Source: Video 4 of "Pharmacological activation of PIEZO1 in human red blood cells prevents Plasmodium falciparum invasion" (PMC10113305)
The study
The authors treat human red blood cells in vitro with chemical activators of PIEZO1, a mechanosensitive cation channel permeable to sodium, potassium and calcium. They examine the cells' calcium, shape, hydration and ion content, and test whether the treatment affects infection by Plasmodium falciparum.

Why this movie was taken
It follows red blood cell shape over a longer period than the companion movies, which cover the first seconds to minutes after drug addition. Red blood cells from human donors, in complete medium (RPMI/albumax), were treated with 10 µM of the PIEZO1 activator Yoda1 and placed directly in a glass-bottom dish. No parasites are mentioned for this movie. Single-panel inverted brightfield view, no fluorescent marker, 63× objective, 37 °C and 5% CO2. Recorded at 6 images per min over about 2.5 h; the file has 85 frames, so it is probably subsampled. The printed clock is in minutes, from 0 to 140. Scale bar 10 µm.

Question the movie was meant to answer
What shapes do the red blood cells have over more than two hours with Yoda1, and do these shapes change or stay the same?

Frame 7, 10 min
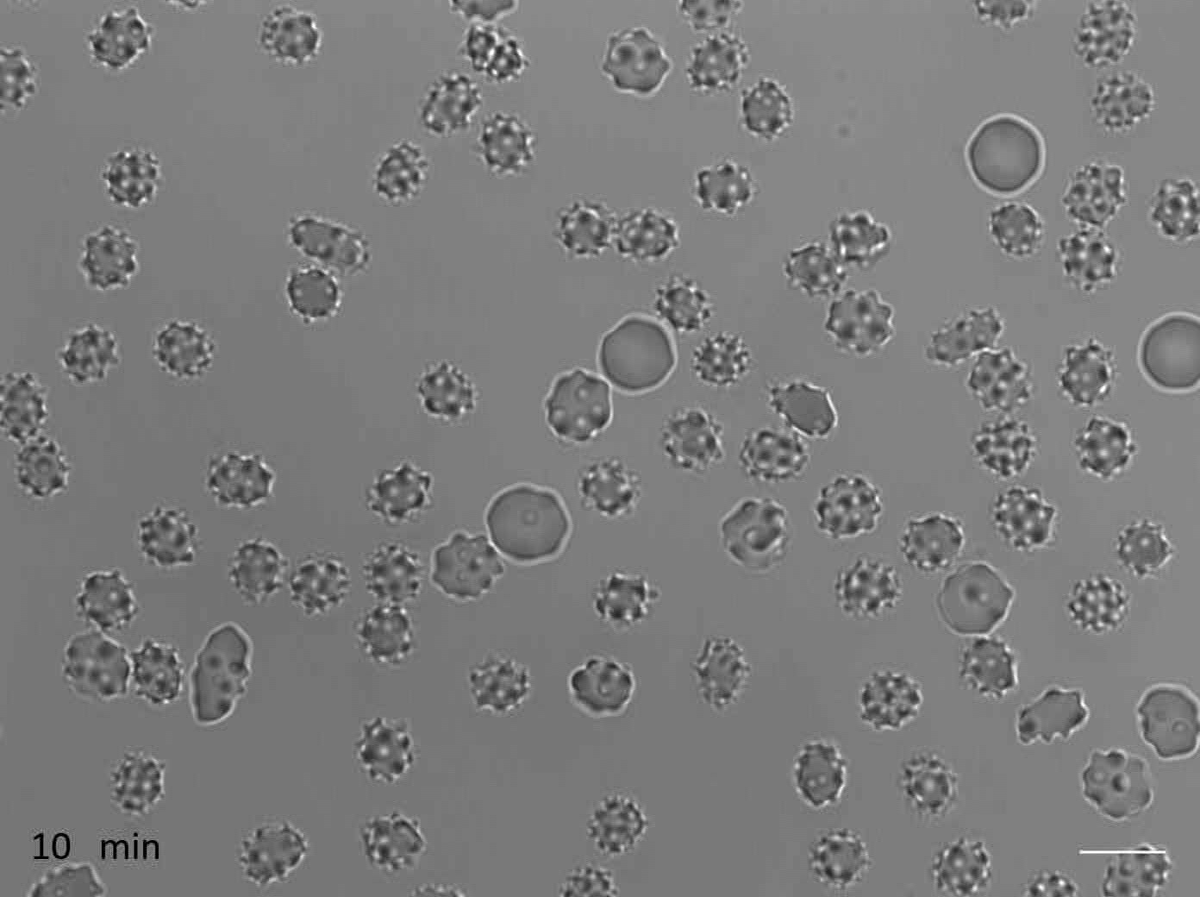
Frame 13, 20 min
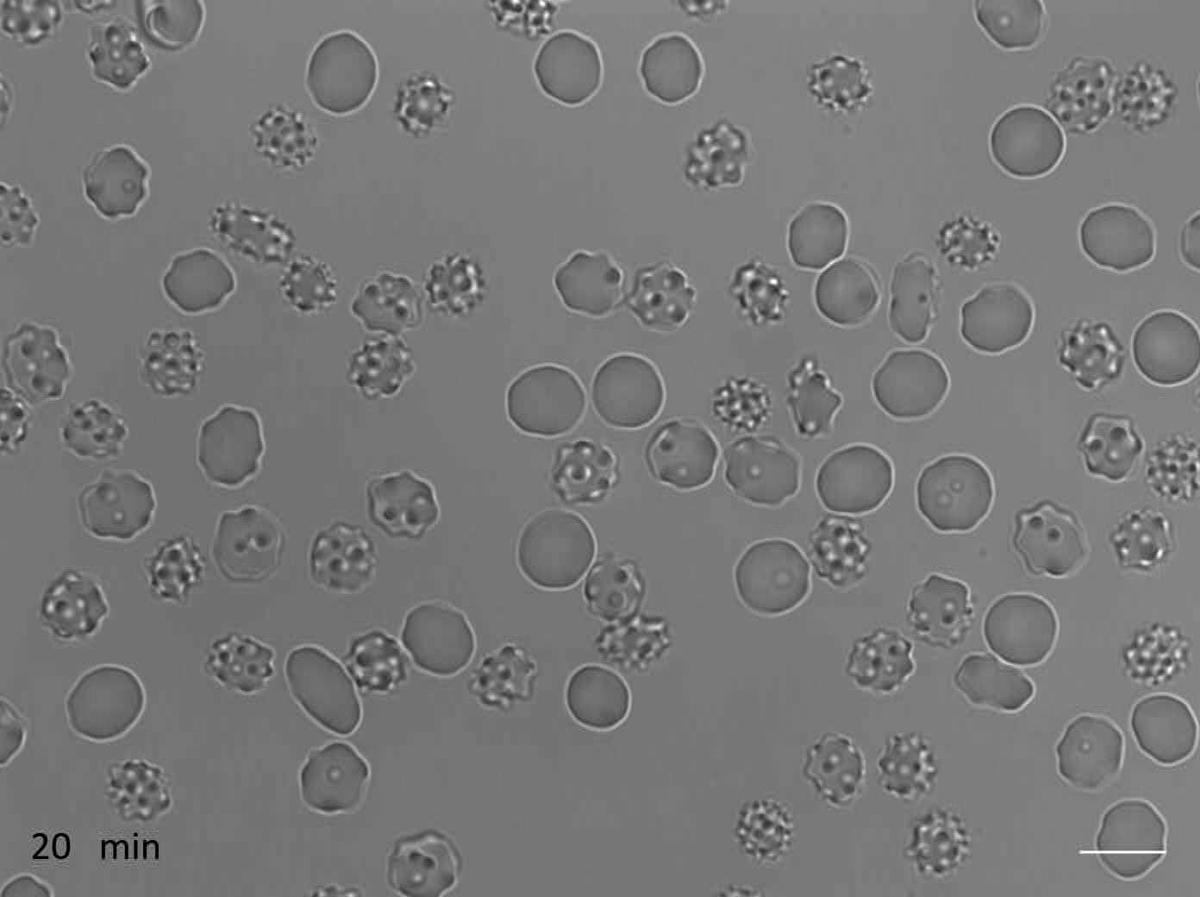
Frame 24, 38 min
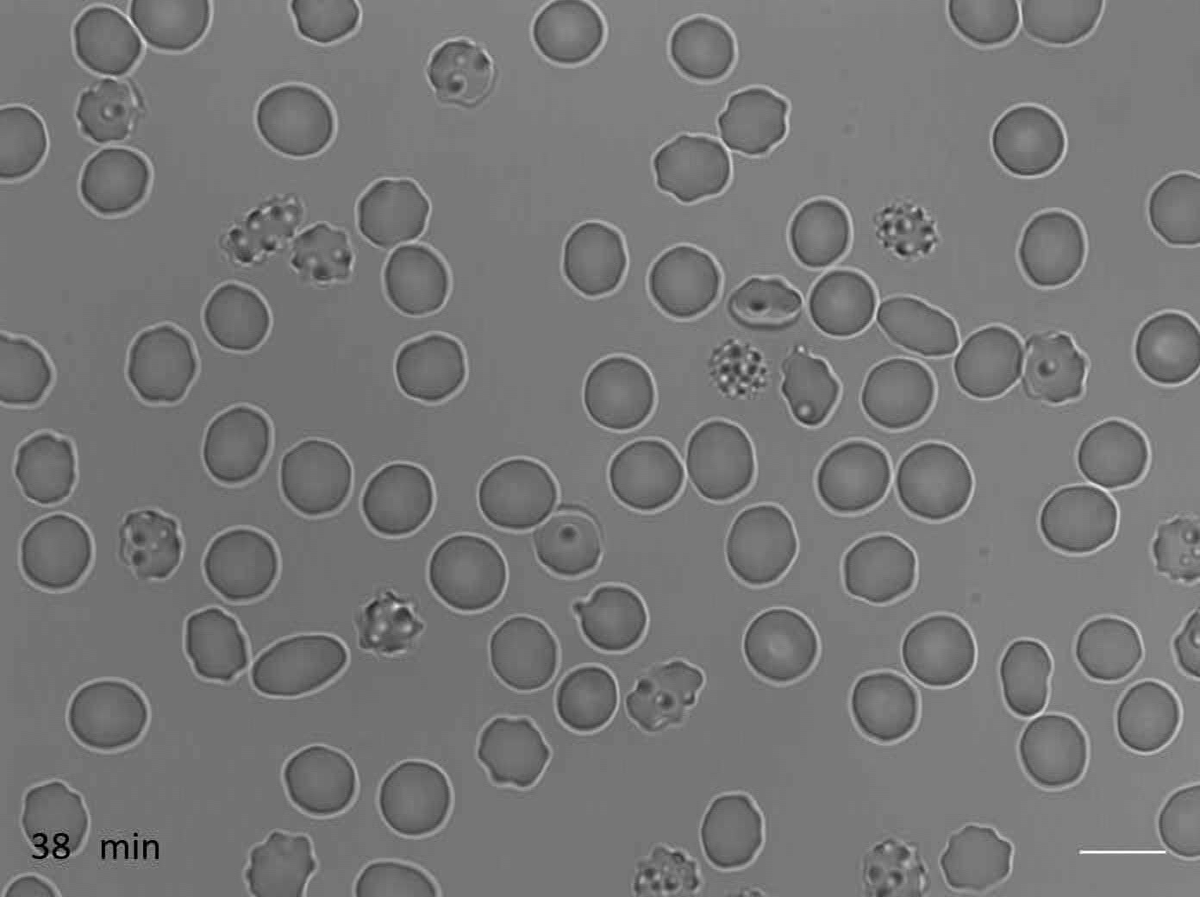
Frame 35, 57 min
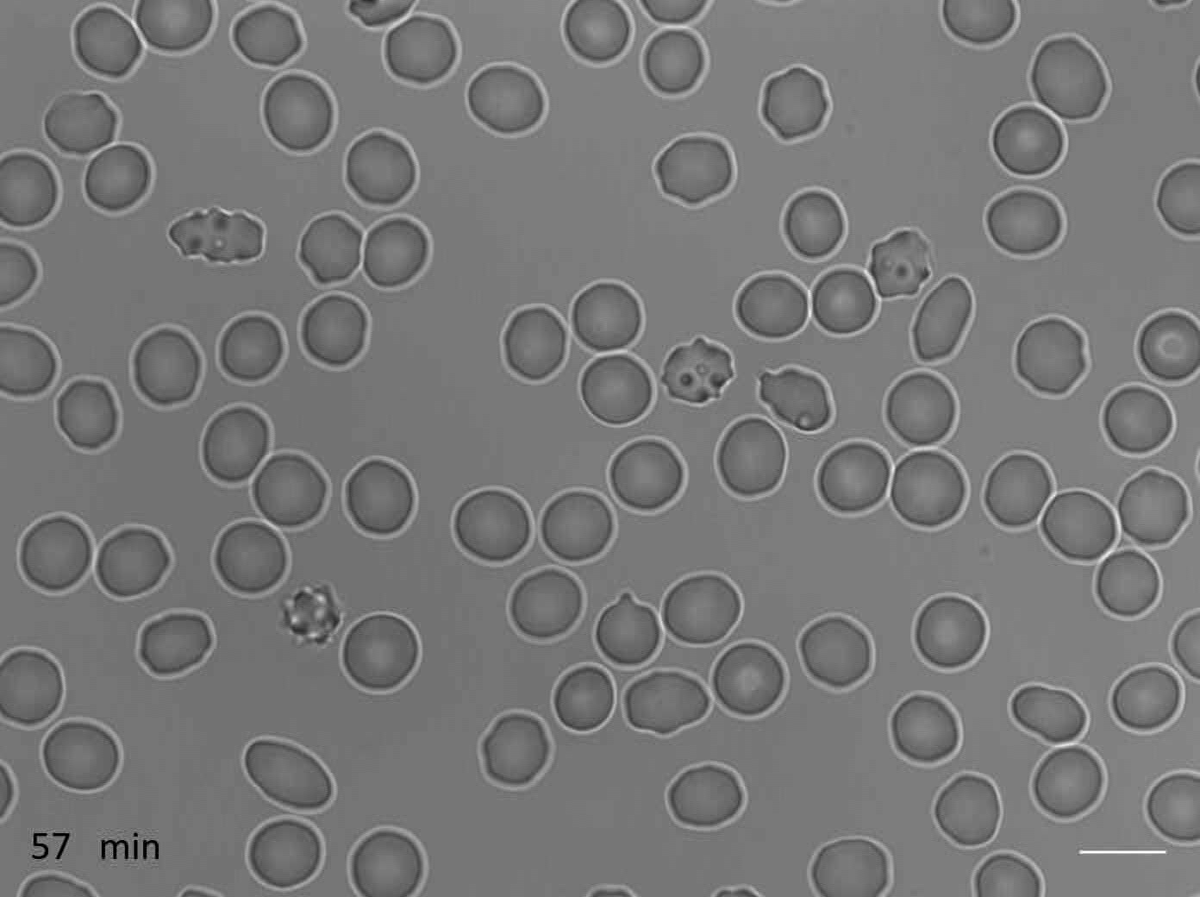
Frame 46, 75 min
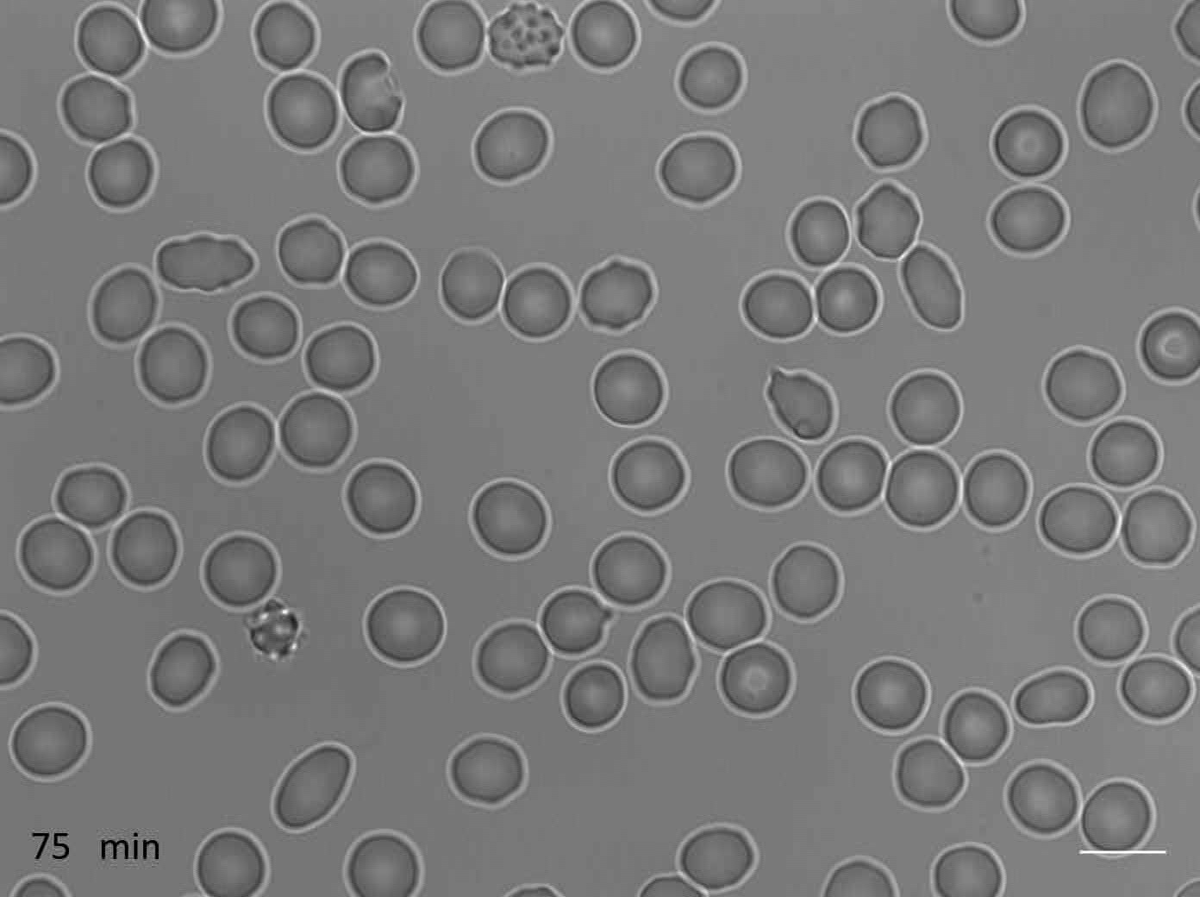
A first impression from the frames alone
Echinocytosis reverses with no described washout, and neighbours recover tens of minutes apart. Seen: nearly all cells start as echinocytes. The first smooth at about 7-10 min, most by about 30-38 min, and stragglers take more than an hour. Smooth cells do not visibly crenate again, apart from one scalloped frame in one cell. Neighbours share medium and glass, so the spread points to cell-intrinsic timing. Established: cells vary in age, hydration, Gardos activity and calcium pump activity. Inference: each cell may cross a threshold as PIEZO1 current wanes or calcium is pumped out. If the drug remains active, the channel or the cell has adapted.

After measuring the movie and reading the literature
Spiky red cells smooth out at staggered times
Human red blood cells made spiky by a PIEZO1-activating drug nearly all become smooth over about two hours without described washing, close neighbours often at different times, a recovery the authors already show as a graph from this movie.

The cause of this recovery cannot be tested from the movie: there is no calcium signal, no second drug dose, no inhibitor, and I could not track every cell. What follows concerns one dish.

Red cells treated with 10 µM Yoda1 arrive as spiky echinocytes and turn smooth. By eye, spiky cells fall from about 95% at 10 min to 68/87 at 15, 51/80 at 20, 23/85 at 30 and about 5/85 at 50 min. Counting scalloped outlines, the last two are 35/85 and about 18%. The late cell that drifts in is densely spiky on entry at 67-75 min and then fades. One small echinocyte never recovers by 140 min. A focus step at frames 11-12 cannot explain a decline that continues long after.

Close neighbours differ: 35/76, 38/66 and 37/63 cells lie within about 11 µm of an unlike cell at 15, 20 and 30 min. There is no clustering at any time. One result departs from simple independence: at 30 min neighbours are more often unlike than chance (p about 0.03-0.13, uncorrected), absent earlier. None of 25 flagged smooth-to-rough links was a real re-crenation, but the linker is weak.

Cell-intrinsic timing is therefore favoured, not shown. The paper's roughly ten single-cell calcium traces at 5 µM in the same kind of medium vary in peak and mostly fall within 3-5 min, far earlier than shape recovers here. Its bulk trace at 10 µM still rises at 15 min. These conflict, and neither comes from this movie. Drug loss, desensitisation and slow membrane recovery remain open. The other three movies end too soon to test recovery; vehicle cells stay smooth for 20 min on a different slide.

The finding is in the source paper. The text reports return to rounded cells within about 2 h in the presence of Yoda1, the legend says the movie was made to see recovery, and Supplemental Fig. 1 plots it. I did not find neighbour asynchrony discussed, but a gradual population curve implies cell-to-cell spread, and variable single-cell responses to the drug are stated in PMC12384225.

What remains is a modest point of record. Supplemental Fig. 1 declines more slowly than the posted movie: about 50% echinocytes at 50 min against at most about 18% by my inclusive count. Scoring rules, a wider field or another time zero may explain it. Anyone using the recovery half-time should recount: I get about 22-28 min on the movie clock, against about 50 min in the graph.

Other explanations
These are not exclusive; the first three concern what lowers the signal, not which cell goes first.
Drug loss (albumax, plastic, decay): about 40% as a contributor; never tested; does not by itself explain order among neighbours.
Channel desensitisation with active drug: about 30%; would fit the falling single-cell calcium at 5 µM as well as drug loss does; not separable.
Slow membrane steps after calcium (lipid scrambling or re-sorting, ATP or skeleton recovery): about 35%; fits a shape recovery later than the single-cell calcium fall; no lipid readout.
Arrival time, warming or glass effects: under 10%; most cells have landed by 7-10 min but recovery spreads over more than an hour; no matched vehicle dish on this glass.
Drift exchange of cells: under 5% as the main cause; the same group is seen smoothing in crops.
Focus artefact: under 3%; the decline continues after frame 12.
Contact or optical scoring effect making neighbours unlike at 30 min: possible; weak signal, one frame.

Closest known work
PMC10113305 (opened; source and nearest): same movie, same unwashed recovery, plotted as a population. Left as extra: neighbour counts, absent clustering, the faster decline in the posted movie.
PMC4456639 (opened, passages): mouse cells with 15 µM Yoda1 go discocyte to echinocyte to spherocyte in 2 mM calcium; no return to smooth discs in the passages read.
PMC10813235 (opened, passages): dose-dependent echinocytes correlating with calcium after 30 s Yoda1; no recovery time course found.
PMC12384225 (opened, passages): says responses to PIEZO1 agonists vary among individual red cells through age and channel expression; not shape recovery.
PMC5732905 (opened, passages): review; lists Garcia-Sancho and Lew 1988 on heterogeneous calcium and ATP in calcium-permeabilised red cells (title only).
PMC10365639, PMC13532334, PMC10502313 (opened, keyword passages): no shape recovery found. PMC7928492 (listing only): modelled biphasic volume response.

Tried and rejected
Automatic segmentations failed as counters, so I counted by eye. Full tracking and recovery time against initial area were not achieved. All 25 flagged re-crenations were rejected on inspection. Clustering was sought and not found. My first draft called the late cell lightly crenated; zoomed frames show it dense on entry. My first draft also argued from bulk calcium alone that calcium stays high; the single-cell traces contradict that, so the argument is withdrawn. 'A quarter smooth at 15 min' is corrected to 14/87, or 19/87 with intermediates.

